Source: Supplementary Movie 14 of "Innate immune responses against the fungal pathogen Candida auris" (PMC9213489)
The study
The authors compare how innate immune cells respond to two yeasts, Candida auris (strain BJCA001) and Candida albicans (strain SC5314), in cell culture and in mice, and examine the fungal cell walls.

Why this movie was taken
It is one of a set of live recordings of phagocytes with each fungus. Here live wild-type C. albicans is co-incubated with human macrophages grown for 7 days from blood monocytes of healthy donors (monocyte-derived macrophages, MDMs). The methods give equal numbers of yeasts and macrophages, with yeasts added immediately before imaging. It is a single greyscale transmitted-light view with no fluorescent marker; nothing in the frames is labelled, so the fungal species is known only from the movie description. One image per minute for about 1 h; the printed clock runs from 00:00 to 00:59 (hours:minutes). Playback is 5 frames/s. Scale bar 10 µm. The many small round objects in the background are not identified by the paper.

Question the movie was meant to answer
How do human macrophages and C. albicans cells interact during the first hour together?

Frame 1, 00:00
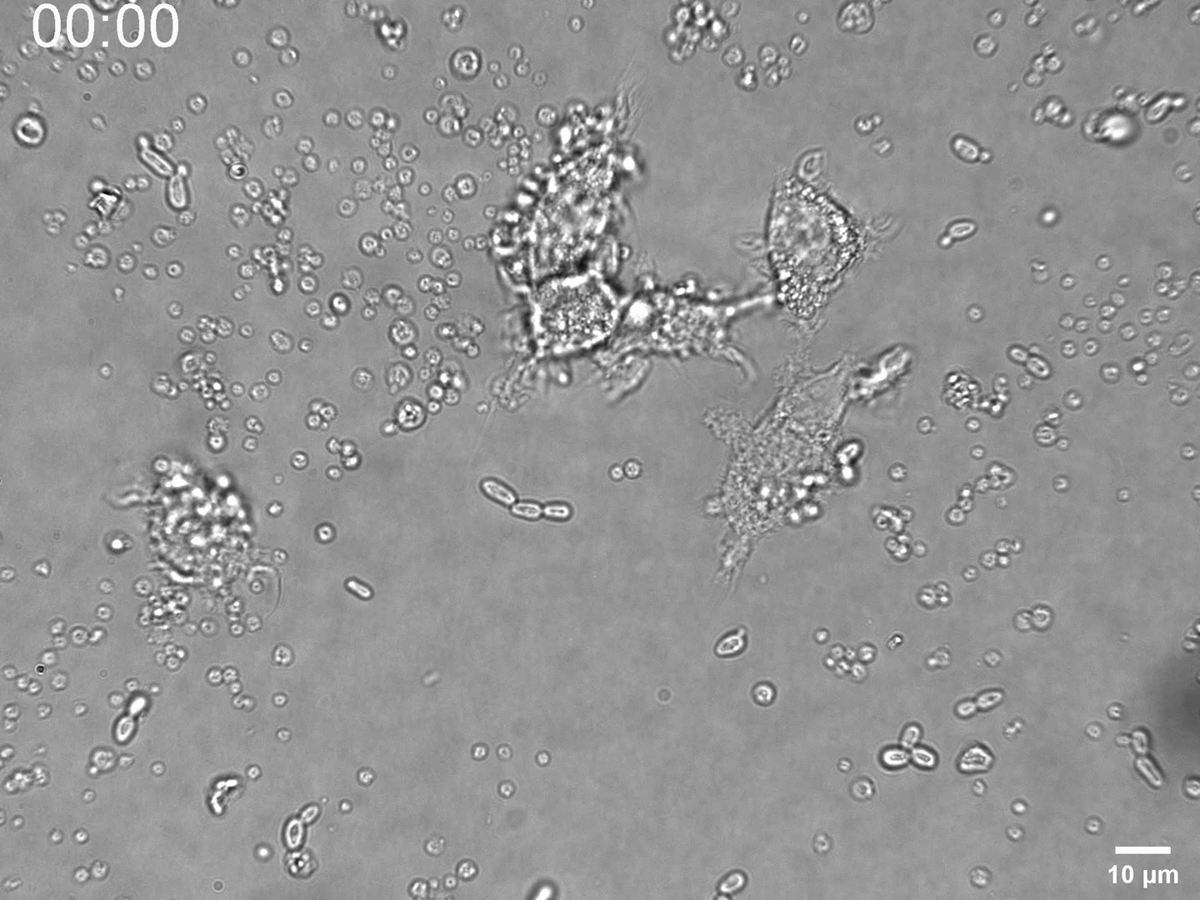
Human macrophages are meeting live yeasts, described as Candida albicans, and most of the fungus is still free. The macrophages are the large granular cells: a group joined at the centre, a neighbour linked to it by a thin process, a flat, spread cell below, and a compact one off to the side. Their ruffled, spiky edges suggest actin-driven membrane probing, though one frame cannot show motion. The yeasts are smooth ovals or short rods, about 5-7 µm long, many still attached as mother-bud pairs or short chains, so they were probably growing recently. None has an obvious long hypha yet, and nothing in the image itself identifies the species.

From other work, macrophages bind Candida wall mannans and β-glucans through lectin receptors such as Dectin-1 and the mannose receptor, then wrap actin-driven membrane around the yeast and seal it into a phagosome. Outer mannan partly hides the β-glucan, and C. albicans can switch to hyphal growth in warm culture, making it harder to engulf. The movie tests whether the macrophages find, capture and contain the yeasts within an hour.

Yeast-like bodies already lie against the spread macrophage, but a transmitted-light view cannot tell attached from swallowed. The three-cell chain and the single rod between macrophages are untouched. The abundant round bodies, about 3 µm across, remain unidentified and should not be counted as yeast.

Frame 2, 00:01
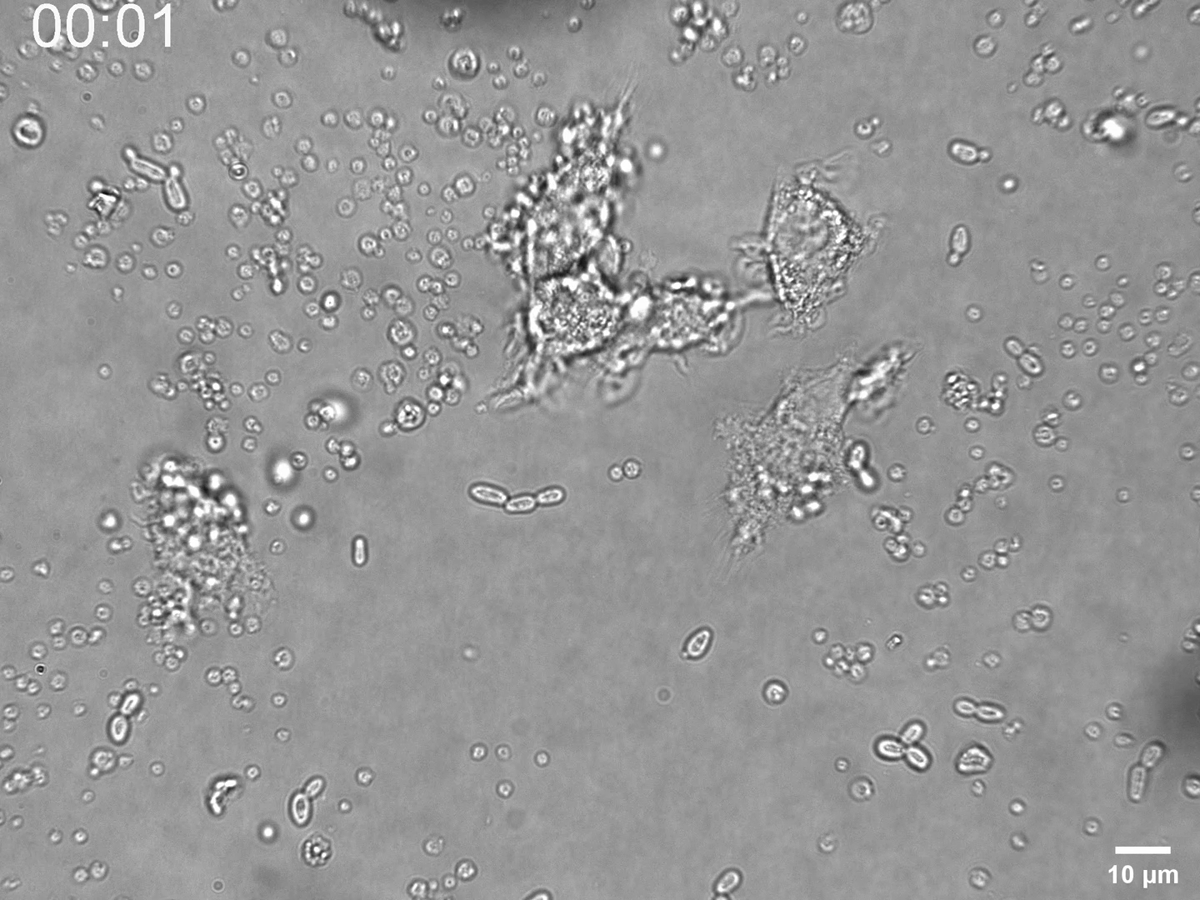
The macrophages are already remodelling their edges, confirming that the ruffles are active, but no yeast is clearly captured in this minute. At the base of the central group, the fringe on one side has drawn out into a pointed process, while the curled folds under the adjoining cell have changed shape. The spread macrophage has pulled in its trailing tip. Changes this quick fit actin assembling and collapsing under the membrane, which lets a macrophage sample its surroundings. The thin bridge between neighbours persists.

The free yeasts drift and turn: the single rod has moved about 6 µm and rotated, and the three-cell chain has bent and shifted. Candida yeasts cannot swim, so this is passive motion in the fluid. Most nearby small round bodies hold still, so they are probably settled on the dish.

A yeast pair beside the spread macrophage has pivoted outward, so it is probably loosely held at most and not engulfed. No yeast has visibly lengthened.

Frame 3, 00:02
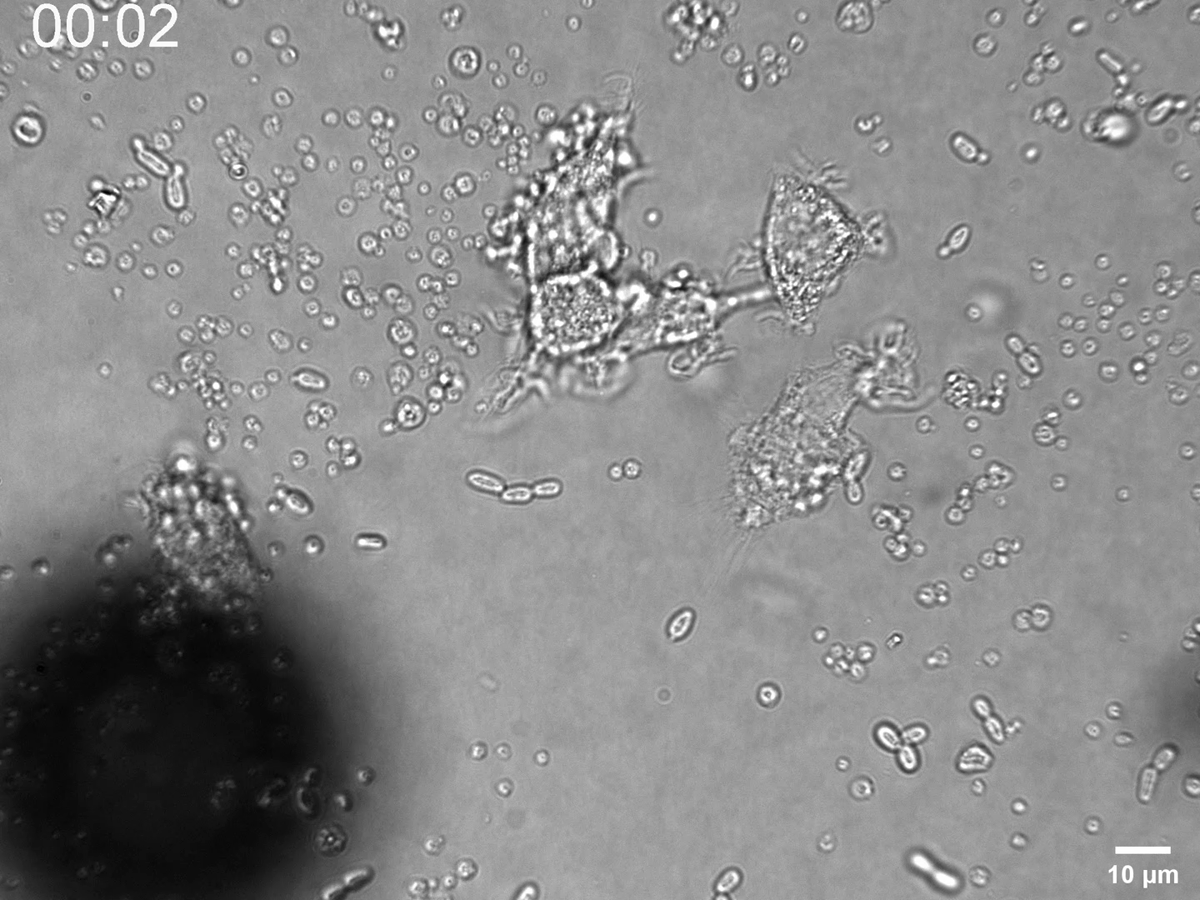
The spread macrophage is polarising: the end nearest the central group has opened into a fan of curled ruffles with a long, thin process reaching outward, while its opposite end has pulled in a few micrometres. This fits actin pushing membrane out at one end and myosin contraction retracting the other, though two minutes is too short to call it migration. The small cell in the central group has also put out a curled fold, and its bridge to the neighbour persists.

The yeast pair beside the spread macrophage has swung back along the cell's edge. Staying there while turning suggests a loose tether, but chance contact is possible and engulfment is not shown.

More yeasts have come into focus near the compact macrophage, where blurred bright bodies sat a minute ago, so fungi are probably still settling and encounters should increase. A large out-of-focus object now shades part of that macrophage, hiding any yeast contact there. No hypha is evident.

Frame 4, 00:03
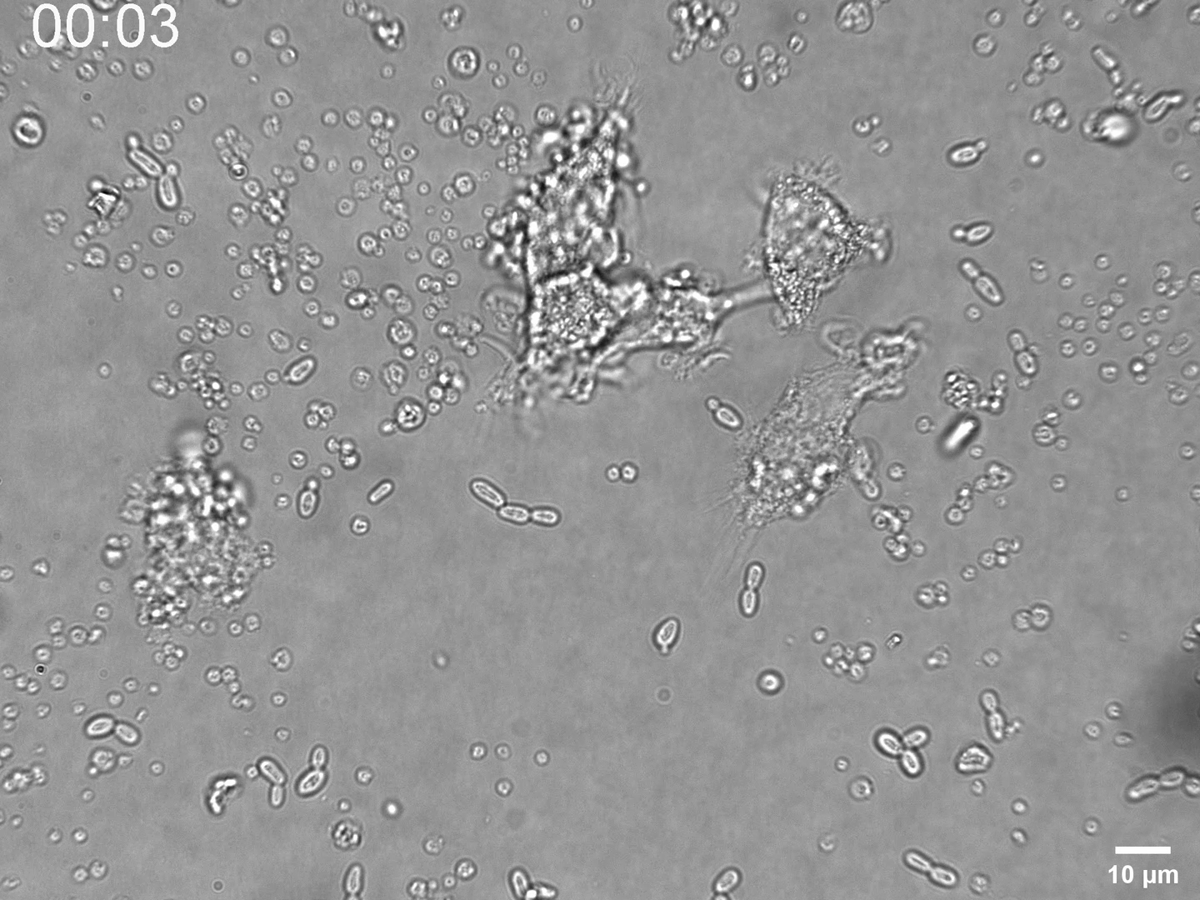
The spread macrophage is starting to cover the yeast pair on its flank. The larger yeast is now overlaid by a thin fold rising from the cell margin, while the smaller one beyond it keeps a sharp, bright rim. Tilt or defocus would be expected to blur both, so membrane creeping over the nearer yeast is the likelier reading, though uptake is not shown.

The free yeasts are meanwhile closing in, carried by fluid motion and settling. A budded yeast has appeared within a few micrometres of the spread macrophage on the side facing the central group, and another pair lies just beyond its retracted end. The three-cell chain has drifted about 4-5 µm. Nothing here requires the macrophages to have pulled these yeasts in. The spread macrophage has withdrawn the long process it put out a minute ago and gathered its ruffles into a tighter tuft, so that extension was probably a brief probe.

The shading object has gone, showing the compact macrophage to be larger than it seemed, roughly 20 by 30 µm, and studded with bright bodies about as large as the small round bodies on the dish. Many are therefore probably stuck to its surface and not its own vesicles. No yeast clearly touches it, and no hypha is evident.

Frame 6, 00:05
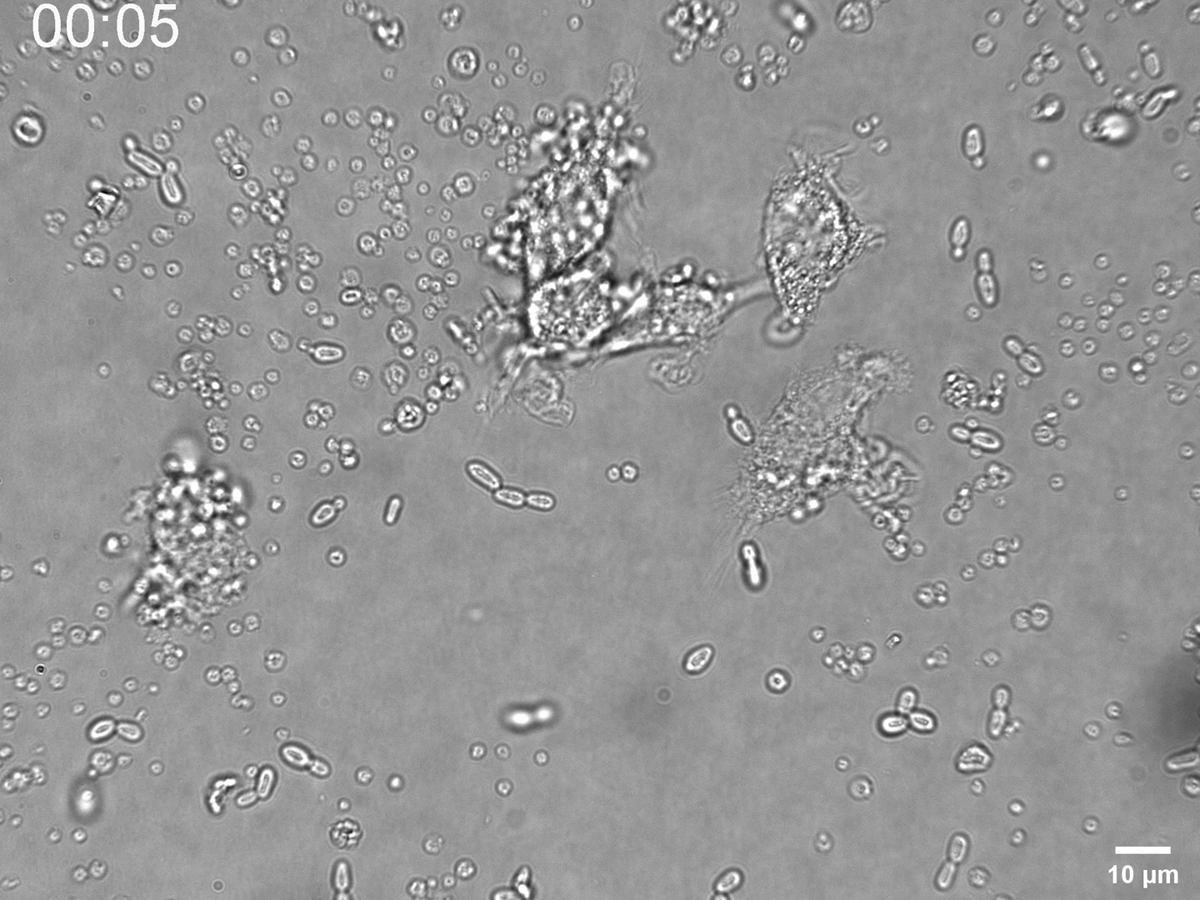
The spread macrophage is drawing membrane over the yeast pair on its flank. At 00:04 both yeasts can still be traced beneath a thin veil that has spread from the cell margin, and by 00:05 folds have grown there into a ruffled mass about 12 µm across that hides them. This order, veil first and ruffles after, favours actin-driven wrapping over the pair simply drifting off, though no sealed phagosome is visible. The tuft at the cell's opposite end flattens into a thin, frilled sheet.

The budded yeast facing the central group has moved about 3-4 µm and now touches the macrophage's edge, with no cup around it yet. Another pair lies closer to the trailing tip. Drift could explain both approaches.

Elsewhere, the central group has pushed out a folded sheet about 10 µm wide, and its neighbour a rounded loop, neither clearly around a yeast. These are probably actin ruffles, which in other macrophages also take up fluid by macropinocytosis, so ruffling alone does not show fungal recognition. No hypha is evident.

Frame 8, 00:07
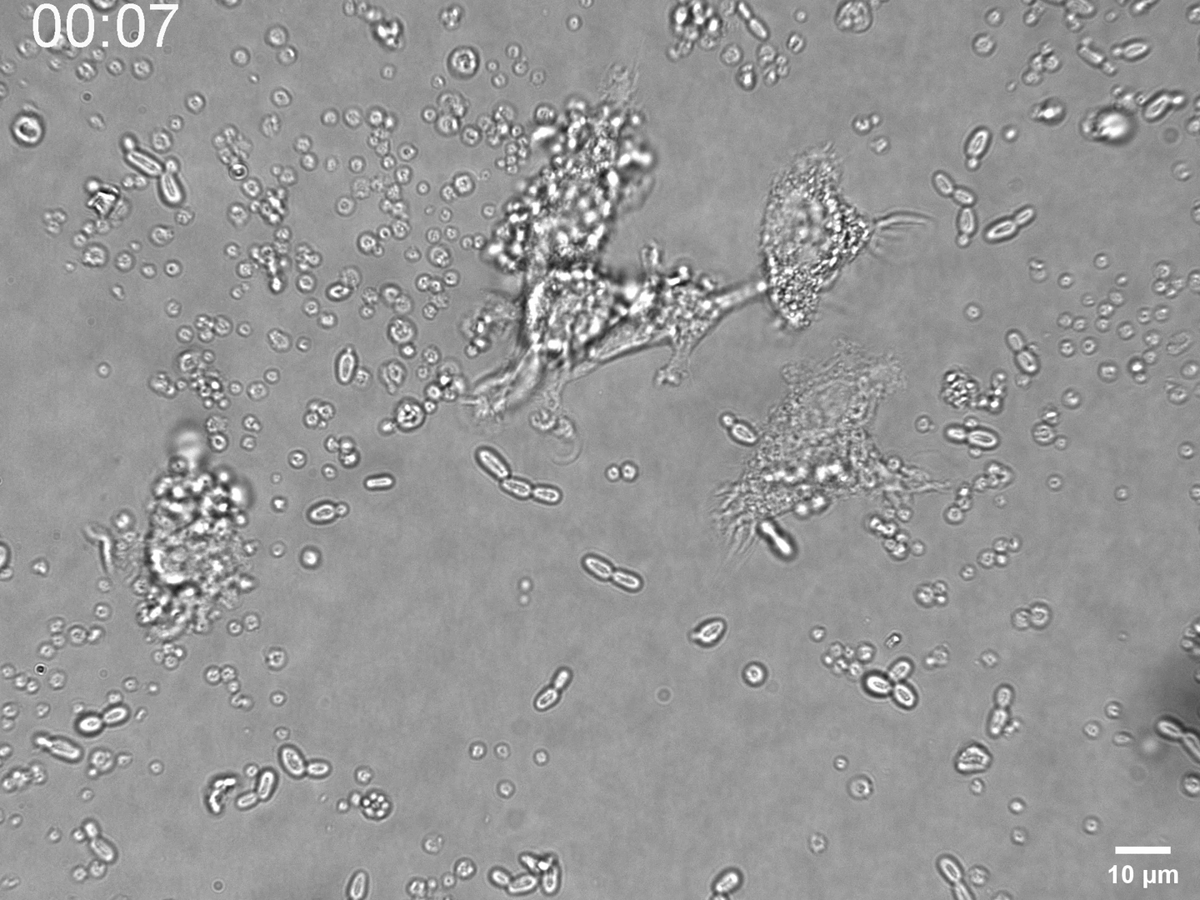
The spread macrophage is redirecting its protrusion toward the end I had called trailing, which now widens into a fringed fan of fine spikes, so its polarity is not yet fixed. The yeast pair beyond that end has moved about 4-5 µm and now abuts the fan. Advancing membrane and drift could both have closed the gap, and no cup surrounds the pair.

The flank ruffles collapse into a flat, pointed sheet, and two faint ovals joined end to end can be made out near its base, where the first pair lay. The yeasts have therefore probably been covered and not released, although the outlines are weak and closure is not shown. The budded yeast on the opposite edge hardly moves while free yeasts drift and turn, so it is probably attached, though not engulfed.

The central group extends its base, and its neighbour sends out spikes about 10 µm long, roughly toward newly arrived yeasts; directed sensing is only a guess. A blurred pair has sharpened into view, supporting continued settling. No clear hypha is present.

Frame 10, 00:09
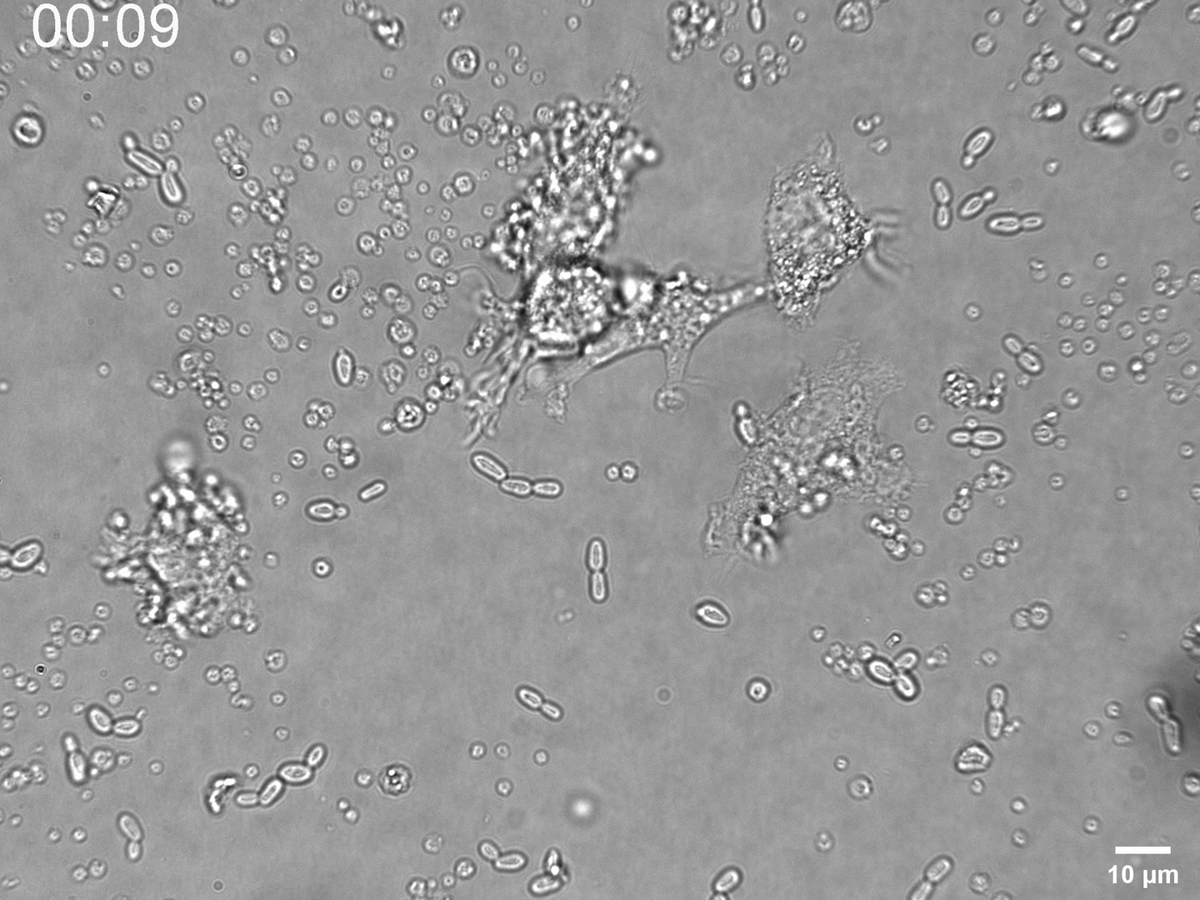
The spread macrophage is engaging a second yeast pair while apparently keeping the first. The pair that abutted its fan loses its rod outline within a minute and becomes a bright, dark-edged spot at the cell margin, while the fan spreads past it as a curled sheet. By 00:09 the spot lies among thick, dark folds. The pair has probably been tipped on end and is being wrapped by actin-driven membrane, as in phagocytic cup formation. Closure is not shown, and tilting beneath ruffles could look similar.

As the flank sheet thins, the first pair shows as two smooth, joined ovals inside the flattened margin, about five minutes after membrane began to cover it. That favours uptake, although a yeast lying under the cell could look alike. In other work, human monocyte-derived macrophages took about 7 minutes on average to engulf wild-type C. albicans (PMC3305454), so the pace is plausible. The budded yeast on the opposite edge pivots but stays in contact, which suggests a flexible tether.

The central group extends a fringed process to within a few micrometres of the nearly stationary three-cell chain, without clear contact, and its curled fold shrinks. The compact macrophage also builds frilled folds, with no yeast clearly in them. No hypha is evident.

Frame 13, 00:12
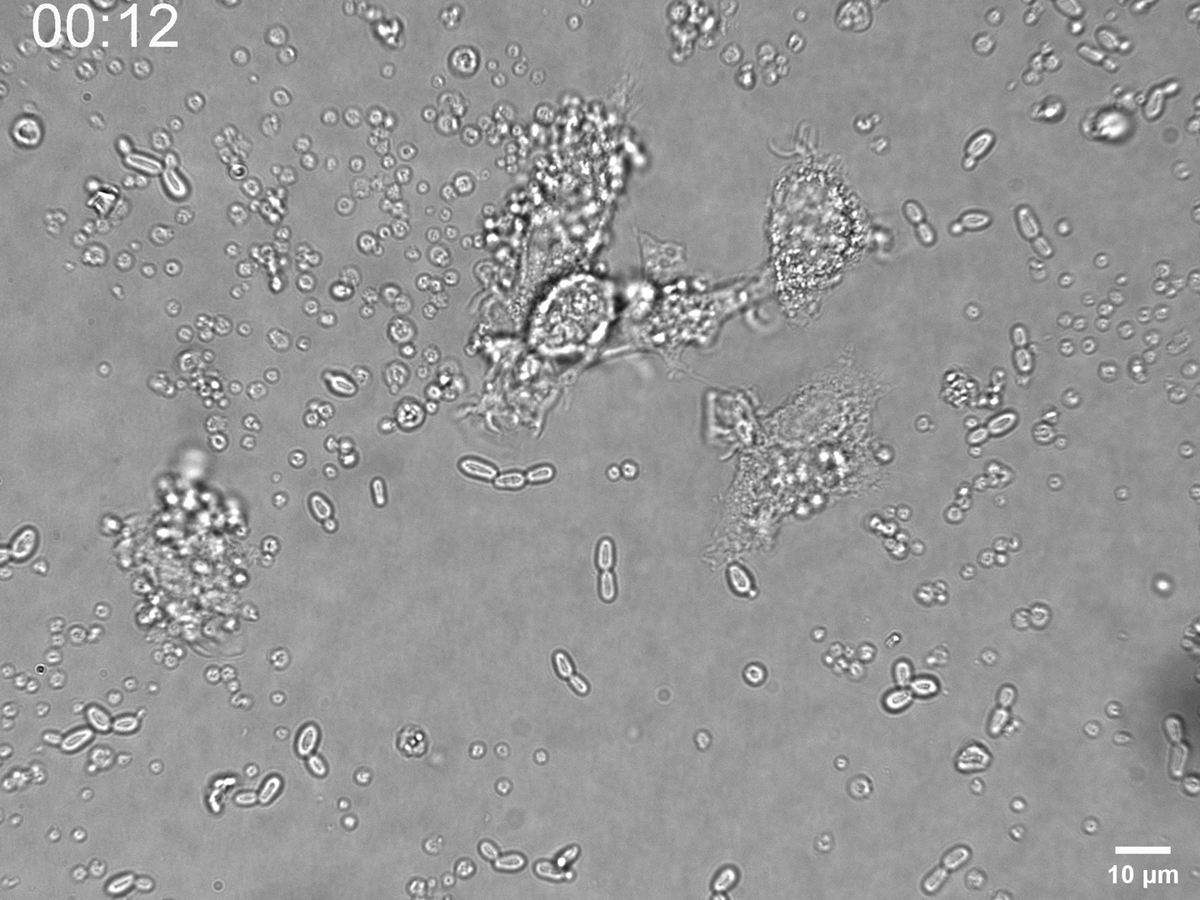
The spread macrophage is now wrapping the budded yeast it had held at its edge, giving the clearest capture attempt so far. A thin fold appears beside the yeast at 00:10, climbs around it by 00:11, and becomes a ruffled pocket about 10 µm across by 00:12. The yeast's outline is still partly visible inside, so contact has probably triggered a local actin-driven phagocytic cup, with closure not shown. The tether was therefore probably a step toward uptake, not an alternative to it.

At the opposite end, the folds from 00:09 subside and no yeast pair can be made out. It may have been swallowed among the bright vesicles, but release or concealment remains possible. Another budded yeast drifts up to that tip.

The central group's spikes merge into a broad ruffled sheet, leaving the three-cell chain free, while its neighbour retracts most of its spikes. A free four-cell yeast cluster separates into two pairs, either by mother-daughter separation or because the pairs were only touching. No hypha is evident.

